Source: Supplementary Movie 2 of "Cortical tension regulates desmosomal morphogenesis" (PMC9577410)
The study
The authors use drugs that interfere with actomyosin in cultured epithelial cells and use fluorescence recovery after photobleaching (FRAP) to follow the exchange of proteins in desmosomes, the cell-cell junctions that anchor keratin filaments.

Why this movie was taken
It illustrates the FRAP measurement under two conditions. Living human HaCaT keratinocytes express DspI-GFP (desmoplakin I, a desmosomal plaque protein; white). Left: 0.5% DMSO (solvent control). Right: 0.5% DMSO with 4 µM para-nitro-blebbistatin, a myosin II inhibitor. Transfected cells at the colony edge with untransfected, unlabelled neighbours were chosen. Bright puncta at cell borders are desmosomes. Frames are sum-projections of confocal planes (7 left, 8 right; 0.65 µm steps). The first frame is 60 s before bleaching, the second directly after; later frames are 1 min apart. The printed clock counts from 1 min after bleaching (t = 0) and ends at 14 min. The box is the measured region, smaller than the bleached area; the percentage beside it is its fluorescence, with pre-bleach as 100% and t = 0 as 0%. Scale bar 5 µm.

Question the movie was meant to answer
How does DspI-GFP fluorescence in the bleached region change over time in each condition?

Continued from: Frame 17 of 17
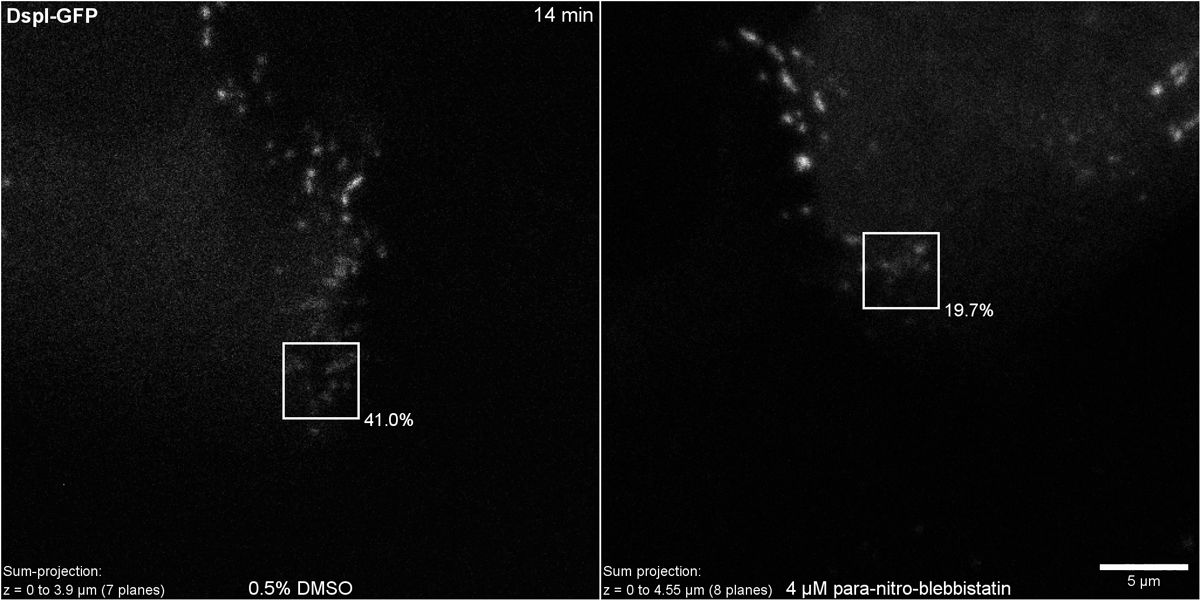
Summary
Desmoplakin anchors keratin to the desmosomal plaque, and FRAP asks how firmly the plaque holds it. Before bleaching, both keratinocytes had assembled plaques along their borders, including the cell in para-nitro-blebbistatin. Bleaching darkened a stretch of each border and dimmed the haze for several micrometres around it. Within the next minute much of the haze had returned, probably by diffusion of soluble DspI-GFP, while the plaques stayed dim. This minute, worth about a tenth of the lost signal, precedes t = 0 and is left out of the percentages.

Slow recovery followed, probably as fluorescent molecules replaced bleached ones in existing plaques while the haze kept refilling. The cells were similar at 2 min (7.0% control, 6.3% inhibited), but had separated by 4 min (18.8% and 10.1%), partly because the control's measured region moved toward brighter cytoplasm. At 10 min they read 32.9% and 19.9%. The control then peaked at 43.2% (13 min) and ended at 41.0%, while the inhibited region stayed near 20%. Spots became clearer in both boxes, so some gain was at plaques. Plaques moved and rearranged in both cells, yet most of their desmoplakin was not replaced.

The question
DspI-GFP recovers slowly and incompletely in both conditions, and by 14 min the control has recovered about twice as much (41.0% against 19.7%). The movie answers this clearly for these two regions: frames 1 and 3 set the scale, frame 7 shows the first clear gap, and frames 9, 11, 13 and 17 show it persisting and widening.

It only partly answers whether myosin II promotes exchange. There is one cell per condition, and single readings move by several points with the position of the region and probably with focus. About half of each region's gain could be haze, because the dimmest parts of the boxes brightened too. Measured against that haze, the spots recovered roughly a quarter of their contrast in the control and a tenth to a seventh in the inhibited cell, so the end-point difference survives; at the plaques themselves it is clear only in the last minutes. Slower release and a smaller exchangeable pool cannot be separated in 14 min.

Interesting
First, the inhibited cell's bright cluster shrank to about half its area and slid roughly 2 µm along the border toward the box (frames 3 to 17), and dim plaques on the far border slid by a similar distance the other way, while boxed recovery stayed low. Plaques may therefore move and pack together without exchanging much desmoplakin. The movement is clear; its independence from myosin is uncertain, since in the study's companion recordings at the same dose thick actin bundles persist and DspI-GFP plaques keep rearranging. Tracking plaques during FRAP across inhibitor doses, with labelled actin and keratin, would test it.

Second, much of the haze returned within a minute but plaques took much longer, suggesting a mobile and a tightly held pool. I am fairly confident, although soluble protein was not measured separately. Bleaching plaque-free cytoplasm, or photoactivating desmoplakin there and watching it reach plaques, would test this.

Third, the control's boxed plaques were dimmer before bleaching. If both panels share one brightness scale, the two regions gained similar absolute amounts of signal, and the different percentages come largely from how much there was to replace. In untreated HaCaT cells, DspI recovery at 18 min falls from 34% to 20% as cultures age from day 4 to day 6 (PMC7010626), a range much like this difference. Plaque size or maturity rather than myosin could therefore explain part of it. This is speculative. Bleaching size-matched plaques in many cells, subtracting local haze, and before and after drug in the same cell would separate these.

